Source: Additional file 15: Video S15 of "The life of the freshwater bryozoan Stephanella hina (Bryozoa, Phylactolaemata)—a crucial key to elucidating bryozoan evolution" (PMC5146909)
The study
The authors collected live colonies of Stephanella hina from ponds in Japan and filmed their form and behaviour. They also separated single zooids from colonies and removed the ectocyst, the transparent jelly-like outer tube, by severing its attachment with forceps.

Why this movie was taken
It belongs to the ectocyst-removal experiments. It shows one living, solitary zooid whose ectocyst tube was removed the previous day; a companion movie shows a zooid lacking its ectocyst. The retraction response is triggered during filming. Single view through a stereomicroscope camera; no stain or fluorescent marker, so colours are those of the animal, its gut contents and debris. The lophophore (tentacle crown) is on the left in the supplied frames. The caption places the basal side on the left, which does not seem to fit, so the match of file to caption is not fully certain. Frame interval and scale are not given.

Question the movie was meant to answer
One day after ectocyst removal, what is the state of the zooid's covering, and how does the animal respond when retraction is triggered?

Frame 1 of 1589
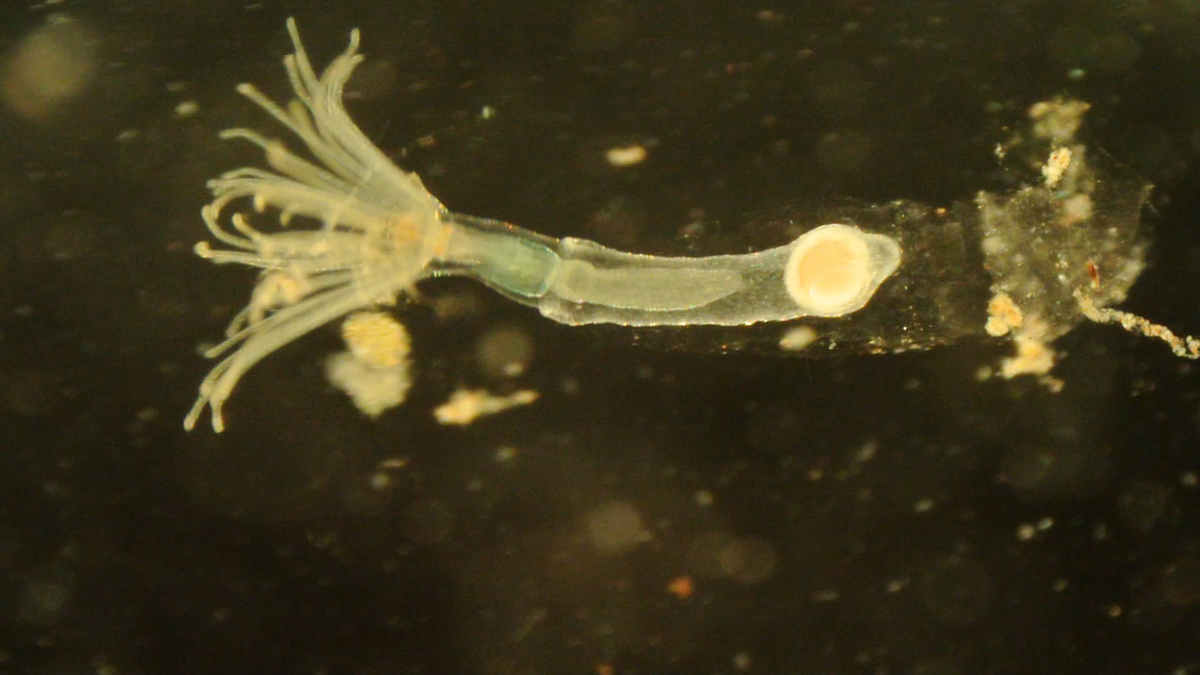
This is a single zooid of a phylactolaemate bryozoan, feeding with its lophophore fully everted. The ciliated tentacles fan out around the mouth; in living bryozoans their cilia draw water and food particles toward it. Behind the crown, the gut hangs in the fluid-filled coelom: a greenish segment, probably coloured by ingested algae, leads to a pale, blunt-ended sac that is probably the stomach caecum. The round, pale-rimmed body filling the basal end is probably a statoblast, the dormant bud that phylactolaemates form on the funiculus.

In this group, body-wall muscles press on the coelomic fluid to push the lophophore out, while retractor muscles anchored in the body wall pull it and the gut back. The thick fold around the greenish segment probably marks where the soft everted wall meets the trunk, and so where it would roll inward.

The experiment asks what the gelatinous ectocyst contributes to this movement, and whether it is replaced. The trunk wall looks intact and the animal can still hold itself extended, so its hydrostatic system works. A faint, particle-studded envelope flanks the basal trunk and continues beyond it; this could be newly secreted ectocyst or a remnant of the old tube, which one frame cannot settle.

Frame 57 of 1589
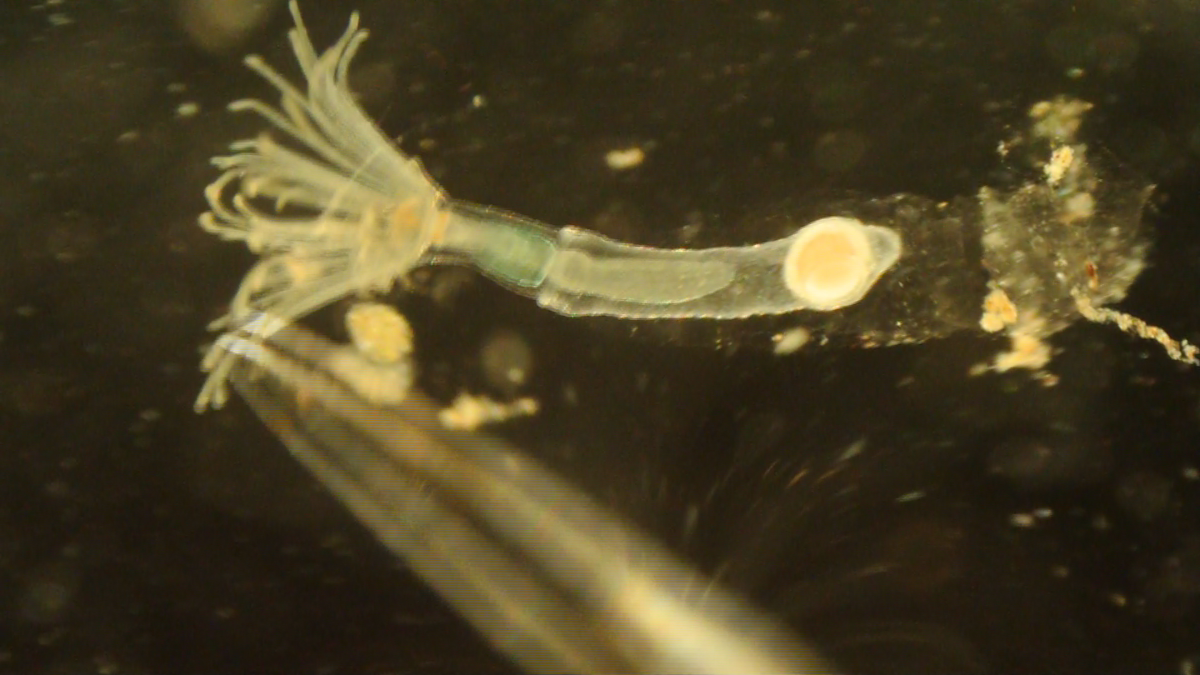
The zooid is now being stimulated mechanically but has not yet retracted. Until the instrument arrives it keeps the same feeding posture; then the tip sweeps in, dragging nearby debris along with the water, and ends up among the outer tentacles on one side. Those tentacles are bent and gathered around the tip, while the rest of the crown stays spread. The slight swing of the crown and trunk is probably passive, from the push and the water it displaces.

The gut shows no clear inward pull: the greenish segment still protrudes beyond the fold at the trunk's edge, and the caecum and the round body keep nearly the same spacing. The retractor muscles therefore have not shortened appreciably. In bryozoans, tentacle sensory cells can signal through the cerebral ganglion to trigger rapid withdrawal. Here the stimulus may still be below threshold, or the response may simply not have begun. The envelope around the trunk base is also unchanged.

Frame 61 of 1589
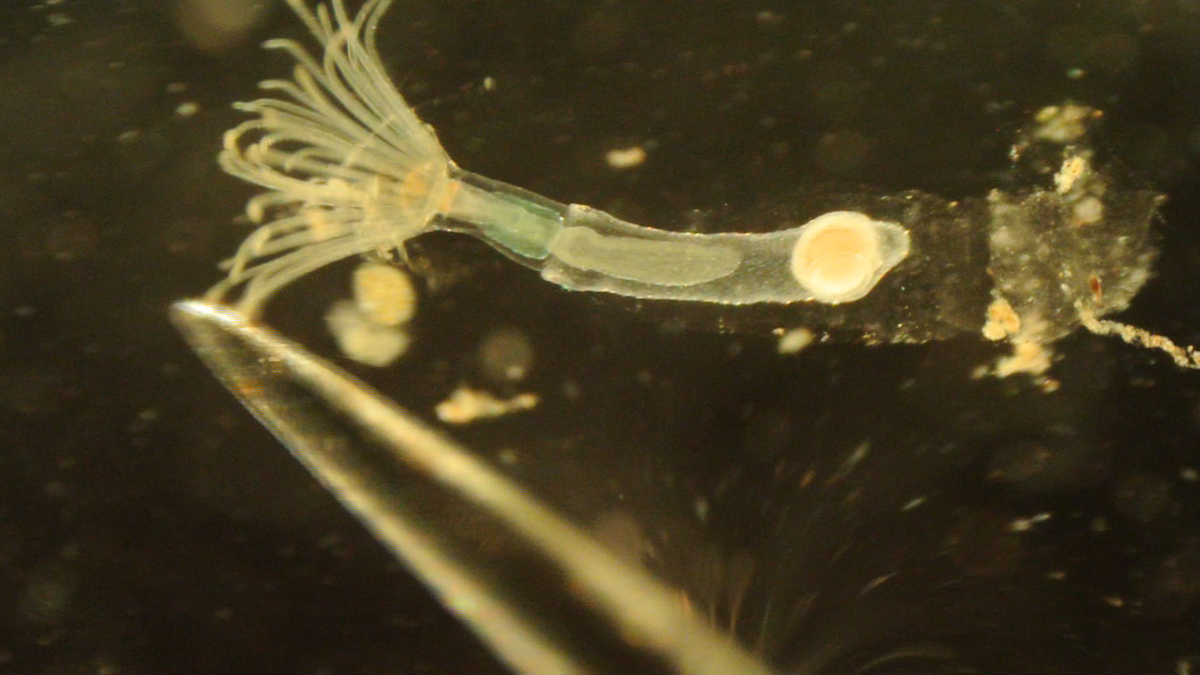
The zooid still has not withdrawn, although the instrument is pressing against its tentacles. As the tip sweeps on past the crown's edge, the tentacles on that side now run straight to it, their ends hidden or pinned there, while the rest of the crown stays open.

The crown end swings away from the instrument more than the basal end, so the trunk bends slightly. That is what a push on a flexible, fluid-filled cylinder would produce. The greenish gut segment and caecum keep their lengths and their position relative to the fold, so the retractors have not visibly shortened. Coelomic pressure is evidently still holding the lophophore out. Either this touch is too weak to trigger withdrawal or the response is delayed.

The particle-studded material beyond the base shifts slightly along with the zooid, while some nearby free debris barely moves. This suggests, without proving, that the envelope is attached to the animal.

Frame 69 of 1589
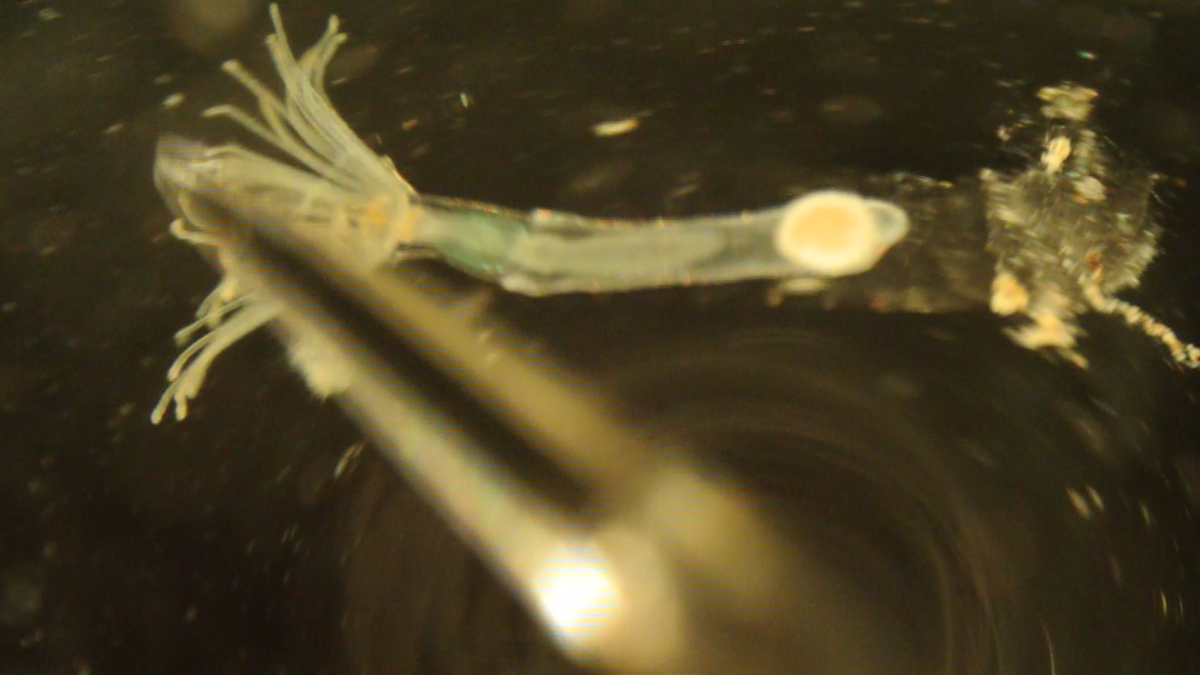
The zooid still does not withdraw, even though the instrument has briefly let go and then come back across the middle of the crown. On release, the pinned tentacles keep a bent but extended shape. On renewed contact they are parted into two groups around the tip, so they bend readily without the lophophore folding inward.

The trunk straightens and the gap between the fold and the round body lengthens slightly, as the crown is displaced away from the base. This is the opposite of retractor shortening and is probably passive stretching or unbending. The greenish gut segment still lies outside the fold, so no inward rolling has begun.

The basal tip keeps its distance from the debris-covered material beyond it while the crown end moves, consistent with the envelope holding the base. However, nearby free debris now shifts sideways along with both, so the shared movement noted earlier is weaker evidence of attachment than it seemed.

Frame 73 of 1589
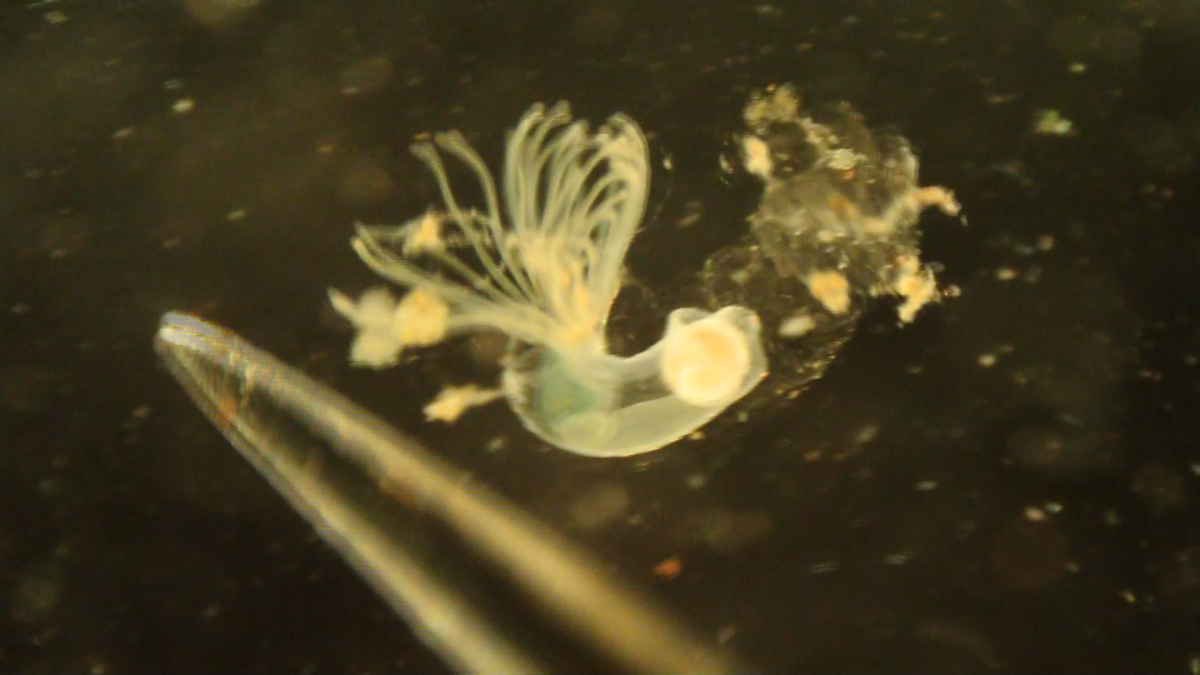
The zooid now retracts, but only partway. Within four frames the trunk has shortened and curled into a C, and the distance between the greenish gut segment and the round body has fallen by more than half. The greenish segment, previously outside the fold, lies within the widened trunk. The retractors have therefore probably fired; the instrument has come free of the crown, so its pressure cannot be holding this posture. The wall around the round body is puckered and bulging, as expected if muscles originating at the base are pulling on it.

The tentacles have gathered into a loose, curved bundle but remain outside. The basal end has been drawn toward the crown as well as the gut toward the base. In this species the retractors originate in the basal epidermis where the zooid is attached (PMC7654017). With the old tube gone, that origin is probably no longer held in place, so the contraction shortens and bends the trunk instead of hauling the lophophore in. Incomplete or one-sided contraction could also contribute.

The particle-studded material has moved with the zooid and stays beside its base, supporting attachment, although stirred water also carries debris.

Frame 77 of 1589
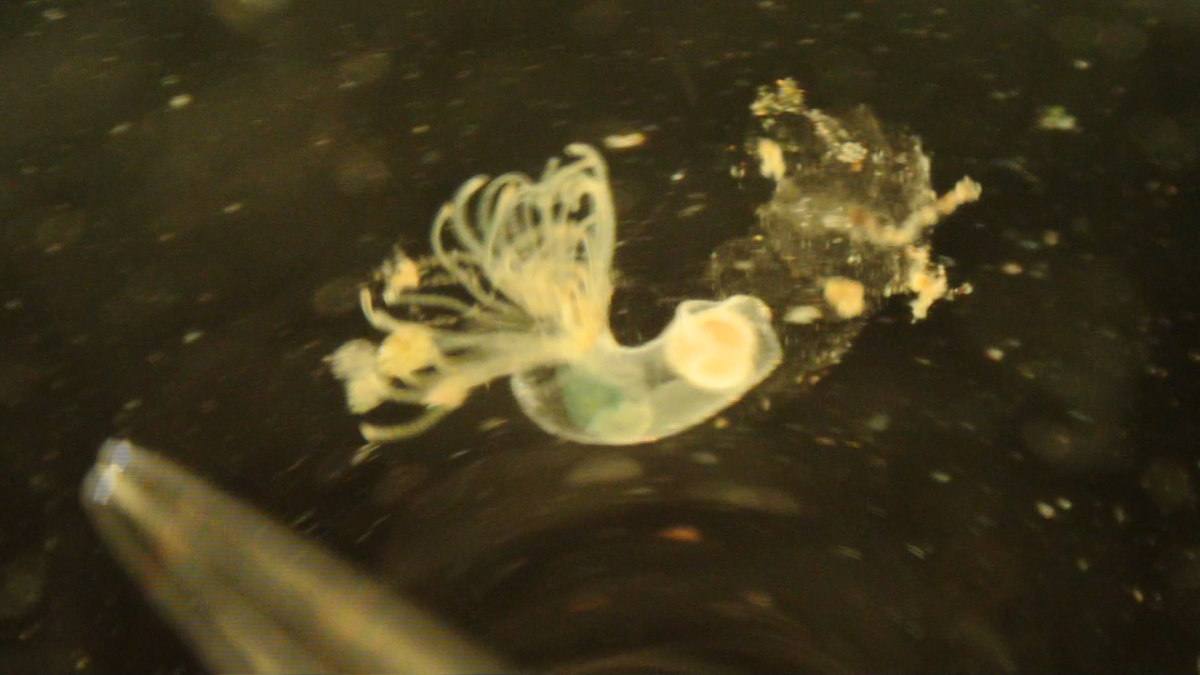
The zooid is still pulling its gut inward, although the trunk is no longer shortening as fast. The greenish segment and the pale gut end have slid toward the round body, leaving clear coelom behind the distal wall, while the trunk keeps about the same length and C-shape. Movement of the gut within a nearly constant trunk fits continued retractor shortening better than passive bending, especially with the instrument now well clear.

The lophophore has not followed. Its base stays at the trunk's rim, and the tentacles remain outside, with many tips curled and the crown split into two groups. The curling may be active flexion, but swirling water and adhering debris could also bend them. Withdrawal may be stalled because the base gives way to the muscles' pull instead of holding still, or it may simply be unfinished.

The wall around the round body has partly smoothed, but peaks remain. The particle-studded material again shifts with the base while some free debris nearby stays put, modestly strengthening the case for attachment.

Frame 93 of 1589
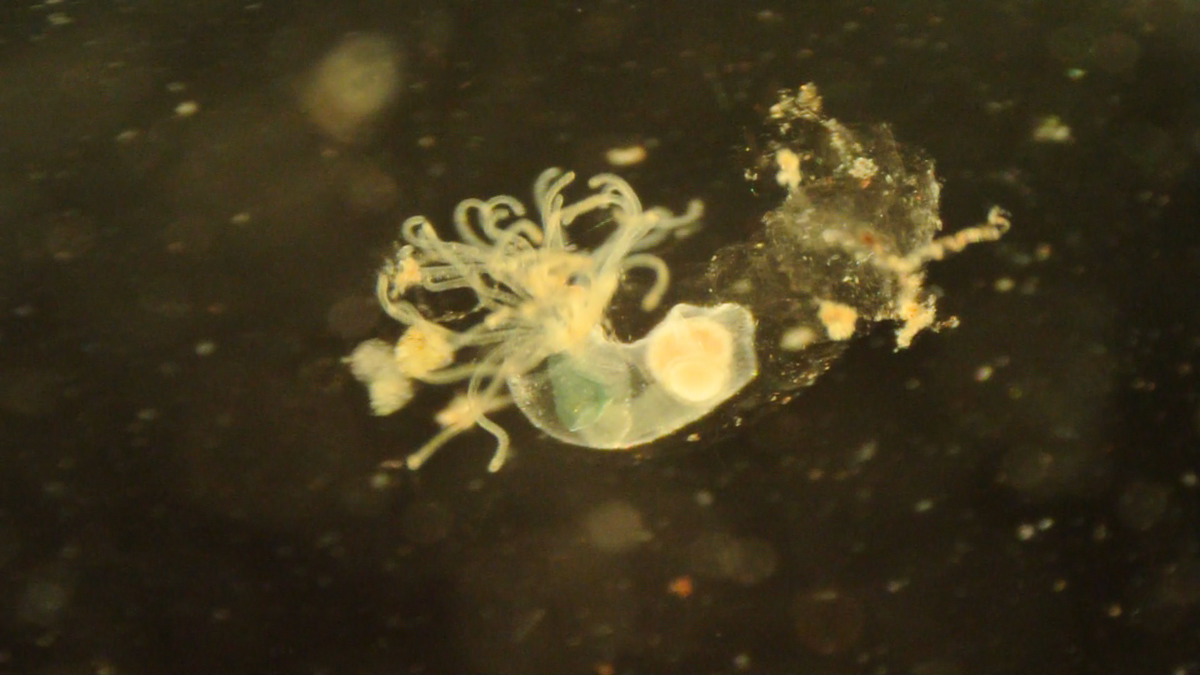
The zooid's retraction has stalled: the trunk stays short and C-shaped, and the gut stays drawn in behind a clear coelomic space, with the lophophore base still at the rim. After a slight further shortening early in this interval, neither the trunk nor the gut moves appreciably. The retractors are probably holding tension, although a crumpled wall could also keep this posture without it.

The tentacles, by contrast, keep moving. They spread from the gathered bundle and curl separately in different directions, even though the instrument has gone and the water is calmer. This favours active flexion: each tentacle of this species carries two longitudinal muscle bands (PMC7654017). Some remain stuck to debris clumps.

The wall around the round body still has angular corners. The particle-studded film remains beside the base and continues beyond it, while the basal tip has drawn slightly away from the debris. This looks like a loose sleeve around the base, but does not show whether it is new ectocyst or a remnant.

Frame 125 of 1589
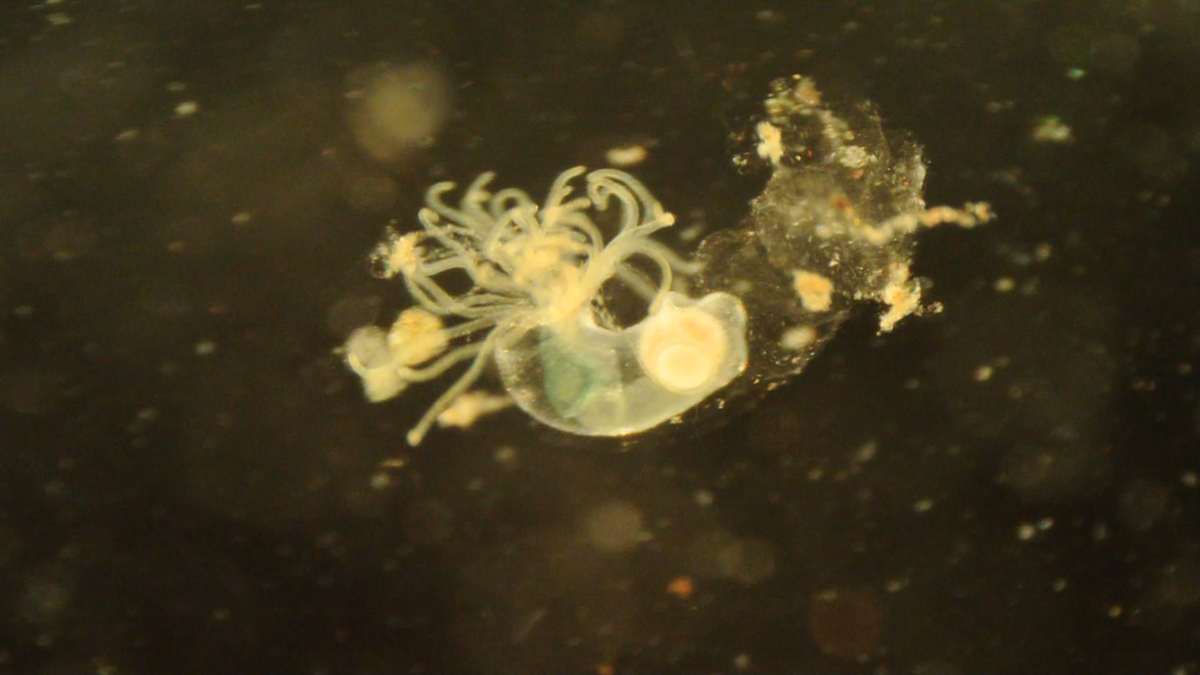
The zooid holds its incomplete retraction: the trunk keeps its C-shape, the gut stays drawn in, and the lophophore base remains at the rim. It neither finishes withdrawing nor begins to re-extend. Sustained retractor tension or mechanical jamming of the unbraced wall could each explain this. The basal wall becomes somewhat rounder while the trunk keeps its length, probably because local muscle pull eases or coelomic fluid shifts, without restoring enough pressure for eversion.

The tentacles remain the most active part. One near the distal trunk bends, then sweeps across to join its neighbours beside the debris clumps, while another reaches back to overlap the wall above the round body. Such separate movements further favour active flexion, so the tentacles are still responsive despite the failed withdrawal.

The particle-studded film swings slowly toward the crown, moving farther than the trunk while several settled particles stay put. It therefore behaves as a loose, flexible sleeve that does not brace the animal. Slow water drift may help move it, and its age remains unresolved.

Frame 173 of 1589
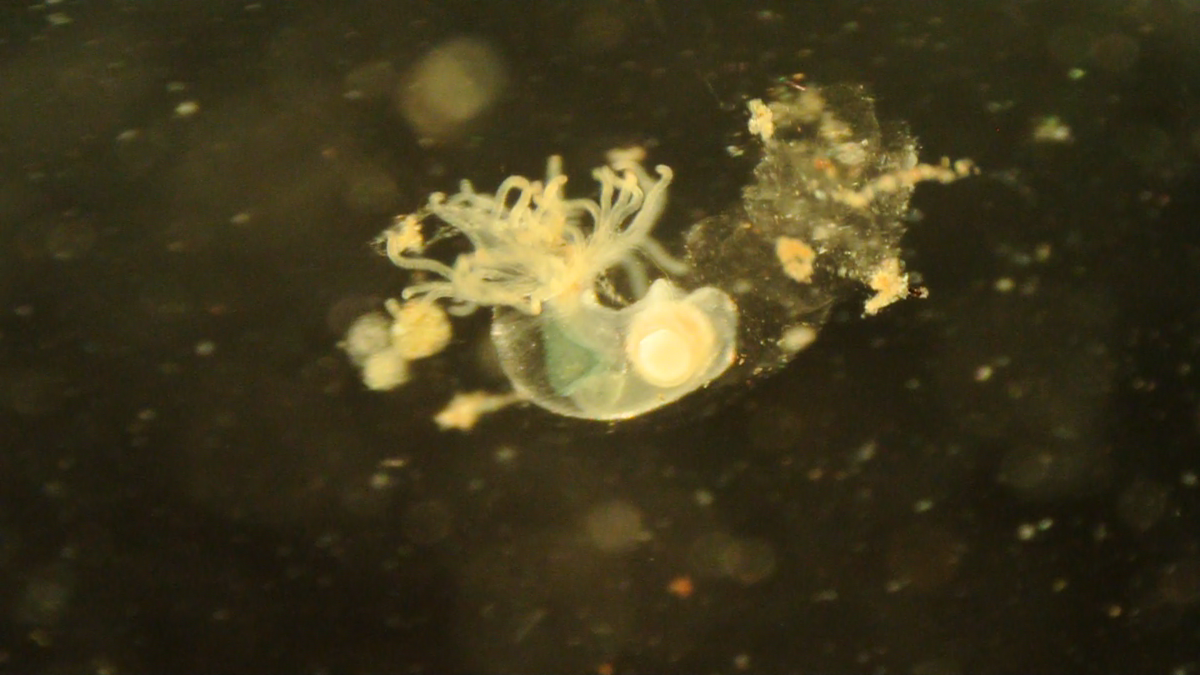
The zooid is still contracting slowly, although its lophophore has not withdrawn. The round body and greenish gut segment draw about a tenth closer together and the trunk's outline shortens slightly. Continued retractor tension is the likeliest cause, although the round body also tilts, which may account for part of the change. The stall was therefore not a fully fixed, jammed state.

The tentacles fold into a tighter bundle outside the trunk. The tentacle that stretched past the distal trunk curls up and pulls back early in this interval, and its neighbours follow, leaving the debris clumps almost in place. The tentacle overlapping the wall above the round body also lifts back into the crown. Because these tentacles move inward separately and away from the debris, active flexion by their own muscles is more likely than drift.

The wall beside the round body sharpens early into a small peak and a deeper notch that then persist, so the rounding noted earlier did not last. Muscles attached there may still be pulling, though slack wall could fold passively.

The particle-studded film rocks with the trunk while settled particles stay still, which fits a loose attachment, although both could be riding the same slow current.

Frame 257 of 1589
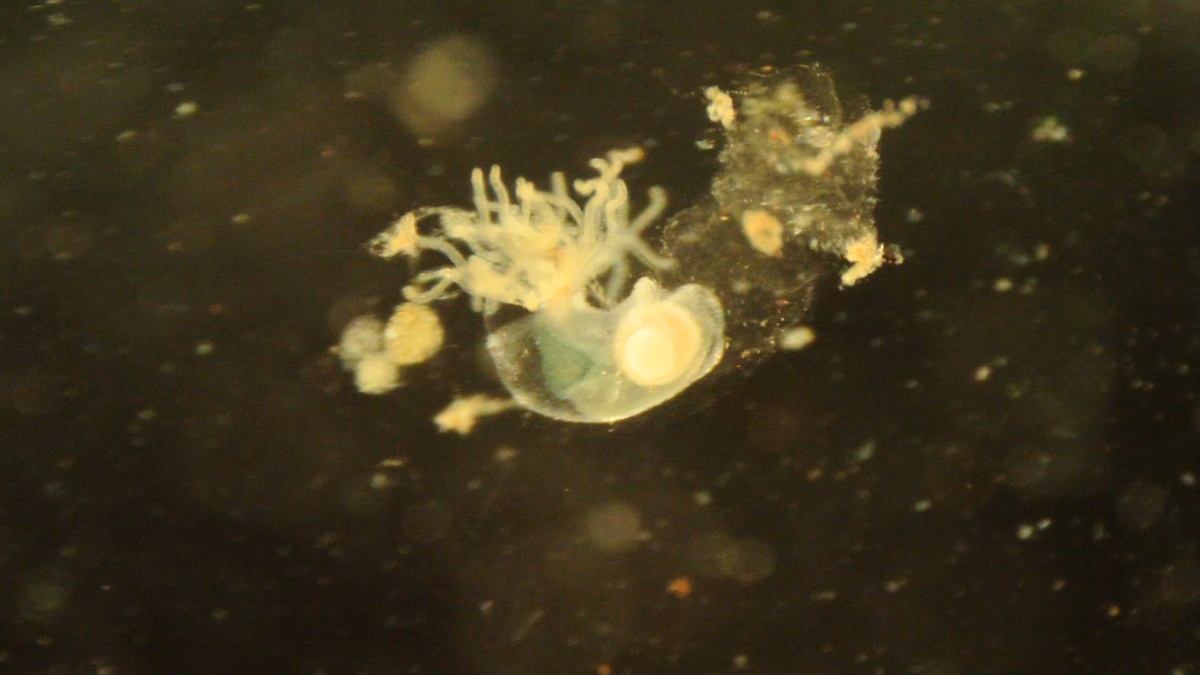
The zooid keeps tightening slowly, with its tentacles still everted and flexing. The round body and greenish gut segment draw closer by nearly another tenth, and the trunk's outline shortens with them, mainly in the first half of the interval before the posture settles. Slow retractor shortening is likely, though tilt of the round body may contribute. The lophophore base stays at the rim, so even this extra pull does not bring the crown inside.

Several hooked tips uncurl into stubbier-looking, more upright tentacles, and one on the side nearest the round body separates from its neighbours as a bent arm. Neighbouring tentacles thus do different things, as expected if each has its own muscles, although some of the apparent shortening may be tilt toward the viewer. The tight bundle was therefore not a step toward withdrawal.

The small wall peak persists, while the basal end rounds slightly.

The particle-studded film swings toward the crown farther than the trunk moves, while its edge by the base shifts little. This pivoting fits a limp sleeve tethered near the base, perhaps carried by slow water. Its origin remains unresolved.

